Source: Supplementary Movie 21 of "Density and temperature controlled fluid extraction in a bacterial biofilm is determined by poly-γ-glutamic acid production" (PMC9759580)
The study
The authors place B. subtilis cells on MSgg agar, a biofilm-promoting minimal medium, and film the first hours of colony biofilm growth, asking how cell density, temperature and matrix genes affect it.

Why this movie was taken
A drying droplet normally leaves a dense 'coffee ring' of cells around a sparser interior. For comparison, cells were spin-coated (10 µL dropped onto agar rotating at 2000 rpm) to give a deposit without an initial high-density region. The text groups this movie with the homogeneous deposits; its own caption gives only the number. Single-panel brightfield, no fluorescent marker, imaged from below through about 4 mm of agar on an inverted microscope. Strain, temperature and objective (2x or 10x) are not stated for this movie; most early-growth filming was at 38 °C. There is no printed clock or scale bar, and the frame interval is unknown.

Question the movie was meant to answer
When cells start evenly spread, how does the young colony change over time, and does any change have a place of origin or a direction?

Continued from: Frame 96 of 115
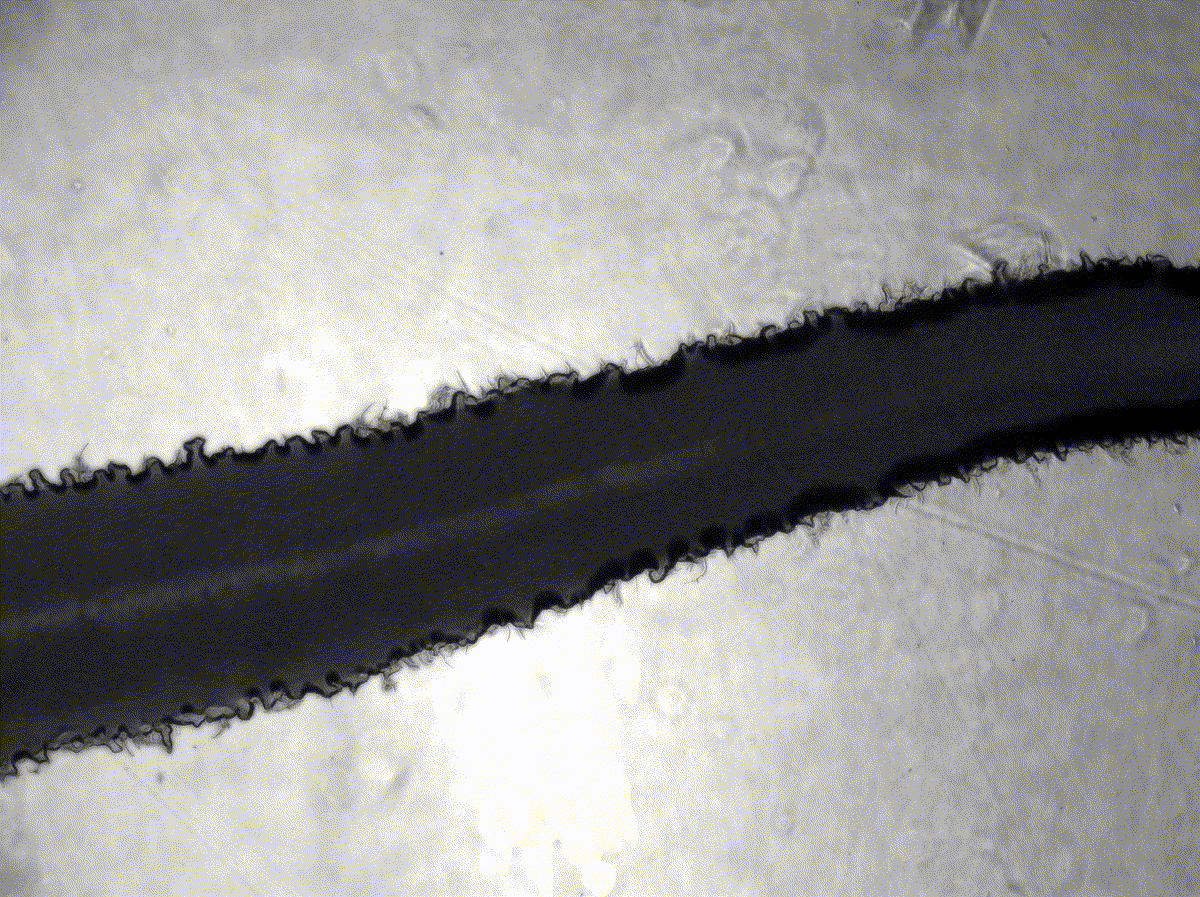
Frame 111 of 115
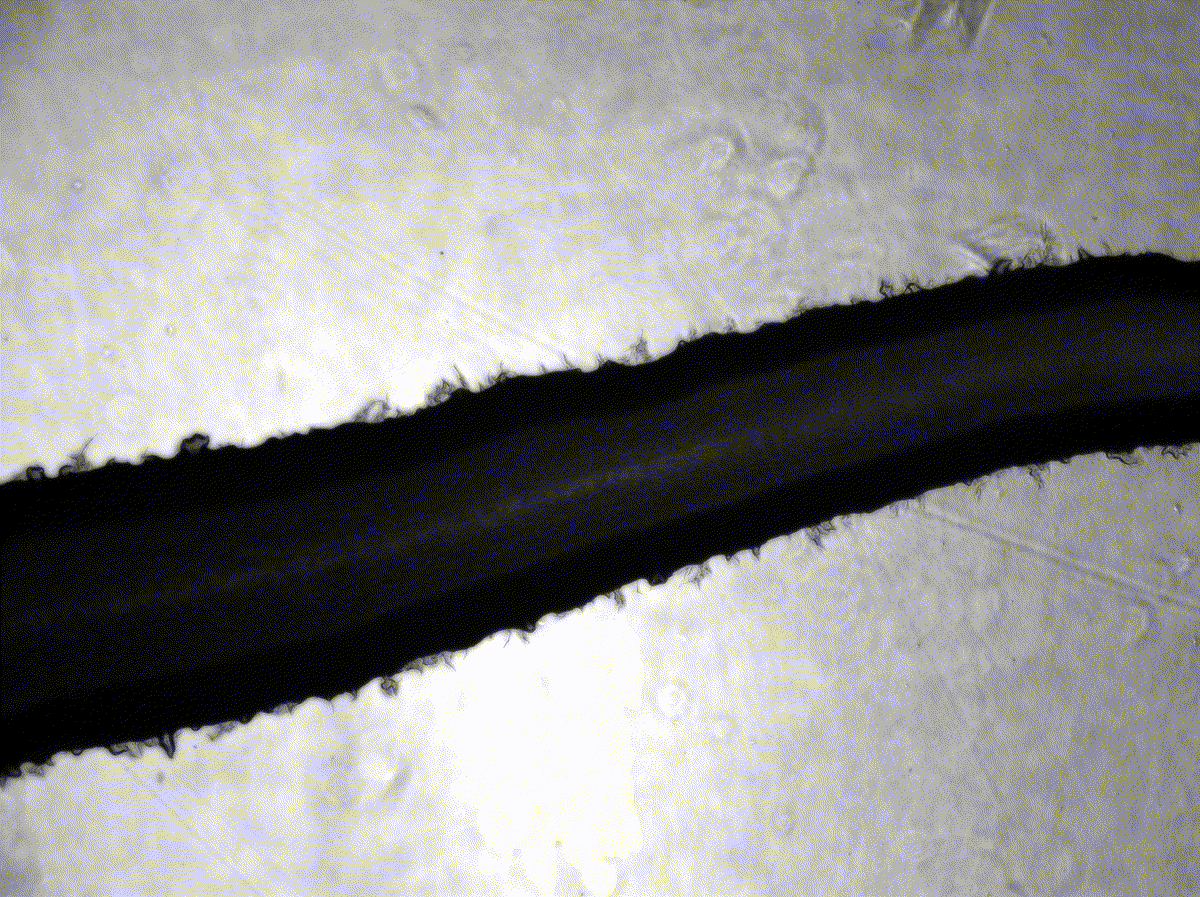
The colony keeps swelling, and the edge change that began in the narrower half now runs the full length of the band. Along both borders, the dark pockets between folds enlarge and fuse in order toward the wide end, which they reach about two-thirds of the way through the interval, so the small pockets there were only delayed. The bands then widen inward more slowly.

The fluid body probably steepens at its flanks, bending light away, as cells and water enter faster than the footprint grows. A narrow strip needs less thickening to gain steep sides, so geometry may set the direction, as could its earlier smoothing. Cells gathering at the edge remain possible.

The borders have not stopped: each creeps outward at an undiminished slow pace, by 2–3% of the band's width. The fluid edge now fills the bays between rim folds and covers much of the rim, smoothing the outline and leaving only tufts of chains protruding. The chains therefore slow the edge but do not hold it. The interior darkens beside steady agar, suggesting thickening, and the midline crest fades most in the wide half. No swarming is visible.

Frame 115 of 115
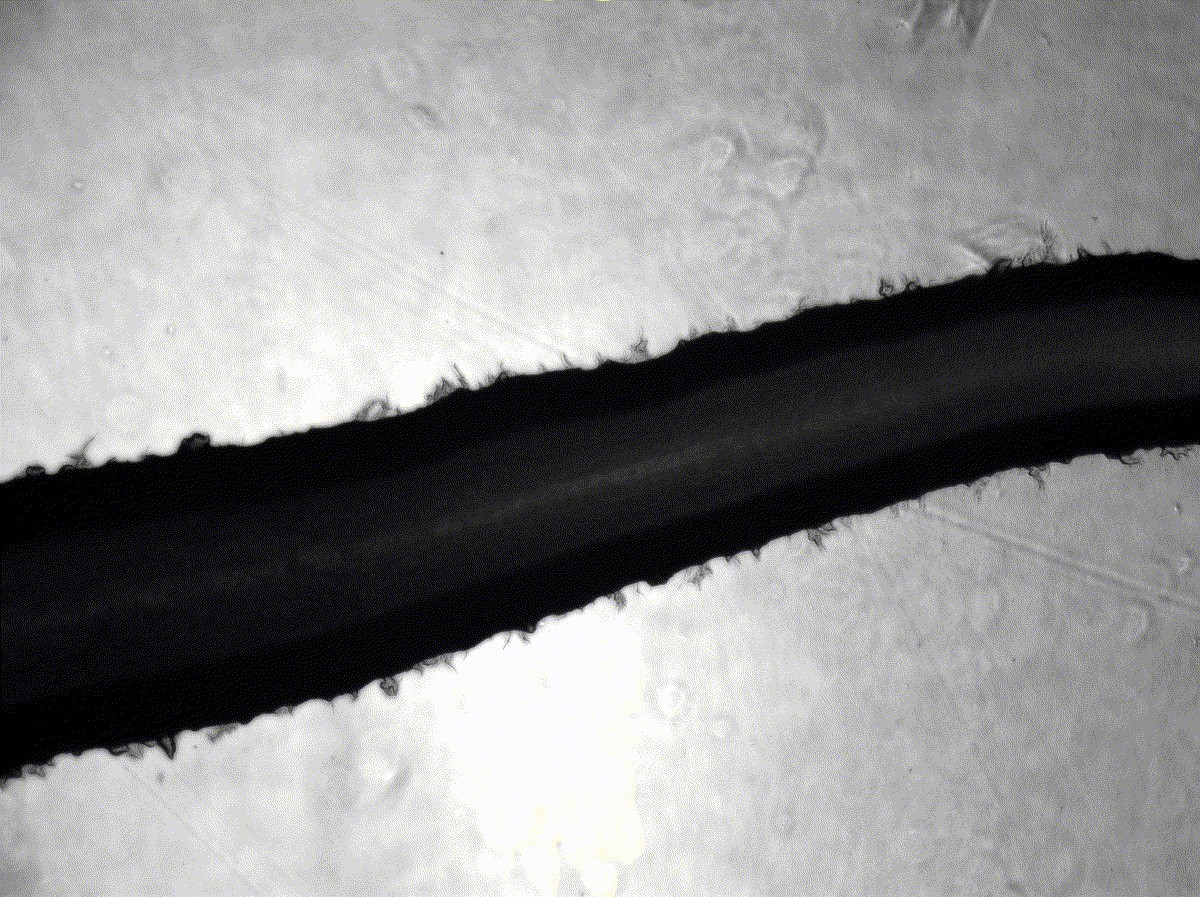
The colony barely changes over these last four frames. The chain tufts and dark edge bands look the same and the faint midline crest only flickers, while the borders keep creeping at their earlier slow pace, together adding about 1% to the width. The edge transition therefore seems to have finished along the whole visible strip, but growth or swelling has not: the fluid-like body is still expanding over its old rim of chains, and it is now so opaque that added cells inside would hardly show.

Taken together, evenly spread founders grew in place nearly everywhere at once and then loosened almost together along the band, with only the thinly seeded margin and the far tip clearly late. The smoothing that followed and the later edge bands did run from the narrower half toward the wide end. A dense coffee ring is thus not needed for the transition itself, and no sharp border-to-border front appeared. Motility, surfactin and osmotic water uptake all remain possible drivers, because brightfield shows neither single cells nor gene activity. No swarming beyond the rim appeared.

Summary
*Bacillus subtilis* founders feed from the agar, divide and crowd together, so growth turns scattered cells into a mechanically connected colony. Times are frame numbers because the interval is unknown. In frames 1–31, founders in a spin-flung band grew in place into microcolonies. By frame 43 these had nearly merged, and short, interlocking strands suggested daughters attached as chains. The remaining gaps closed by frame 58. Through frame 73 the strands coarsened into hooks and loops, probably because confined chains kept elongating, bundling and buckling.

From about frame 76 the interior strands loosened into pale swirls; most were smooth by frame 88 and the last dissolved soon after. Chains may have separated into motile cells, or liquid drawn in by osmotic matrix, such as poly-γ-glutamate, or spread by surfactin may have suspended them and levelled the surface. From about frame 94 to 104, dark edge bands formed and fused, probably as the flanks steepened, and the fluid edge then overran most of the rim of folded chains. The borders crept outward throughout, widening the footprint by about a quarter from frame 58 to 115 and slowing by half after frame 88, without visible swarming.

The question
The movie answers this partly. Early growth had no clear origin: cells thickened along the whole band, with local founder density setting when gaps closed (frames 1–58). The loosening was also close to simultaneous: on the leading side it began within about two frames along the band except at the far tip, which lagged by about three, and the thinly seeded margin followed up to about six frames later. Two later steps did have a direction. Smoothing ran from the narrower half toward the wide end, tip and late margin (about frames 82–92), and the edge bands ran from the tip toward the wide end (about 94–104).

The contrast is with deposits that have a dense border. In the same study's Supplementary Movie 1, the coffee ring turns smooth and dark first and its front moves inward for hours; in Movie 19, a dense line along one side of a strip does the same and sweeps across. Here the interior turned first, the borders last, and no sharp front crossed the band. A dense ring is therefore unnecessary for the transition, but seems to be what makes it start at the rim and travel as a sharp front. The deposit was still a finite, slightly uneven strip, and one movie cannot separate a signal passed between neighbours from regions maturing at different times.

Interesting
1. The chain-like rim outlasts the interior's strands, then is covered by the fluid edge, leaving only tufts. Edge cells may remain in a chaining, matrix-producing state that slows the fluid body. I am confident of the sequence, but unsure of cell state. Reporters for *hag* (flagellin) and *tapA* (matrix) at higher magnification would test this, as would *eps* or *tasA* mutants.

2. Strand texture disappears abruptly after slow coarsening, almost together along the band, suggesting a threshold in local density or secreted product. The loss is clear; its cause is not. In other work on MSgg, poly-γ-glutamate draws in water and creates dark, fluid regions with moving cells, which mutants lacking it do not form (PMC12934947). Tracking sparse fluorescent cells while measuring height, in mutants lacking *pgsB*, *hag*, *lytF* (chain separation), *srfAA* (surfactin) or *eps*, would separate the drivers.

3. Smoothing and edge bands both run from the narrower half toward the wide end. Founder counts show the wide half's late margin was sparse, roughly half to three-quarters of the interior density there, but no clear excess in the narrower half, so strip width may set this timing through geometry, oxygen or nutrient supply. I am fairly sure of the direction and unsure of the cause. Printed strips of varied width at equal density, some cut across by an agar gap, would distinguish geometry from transmission.

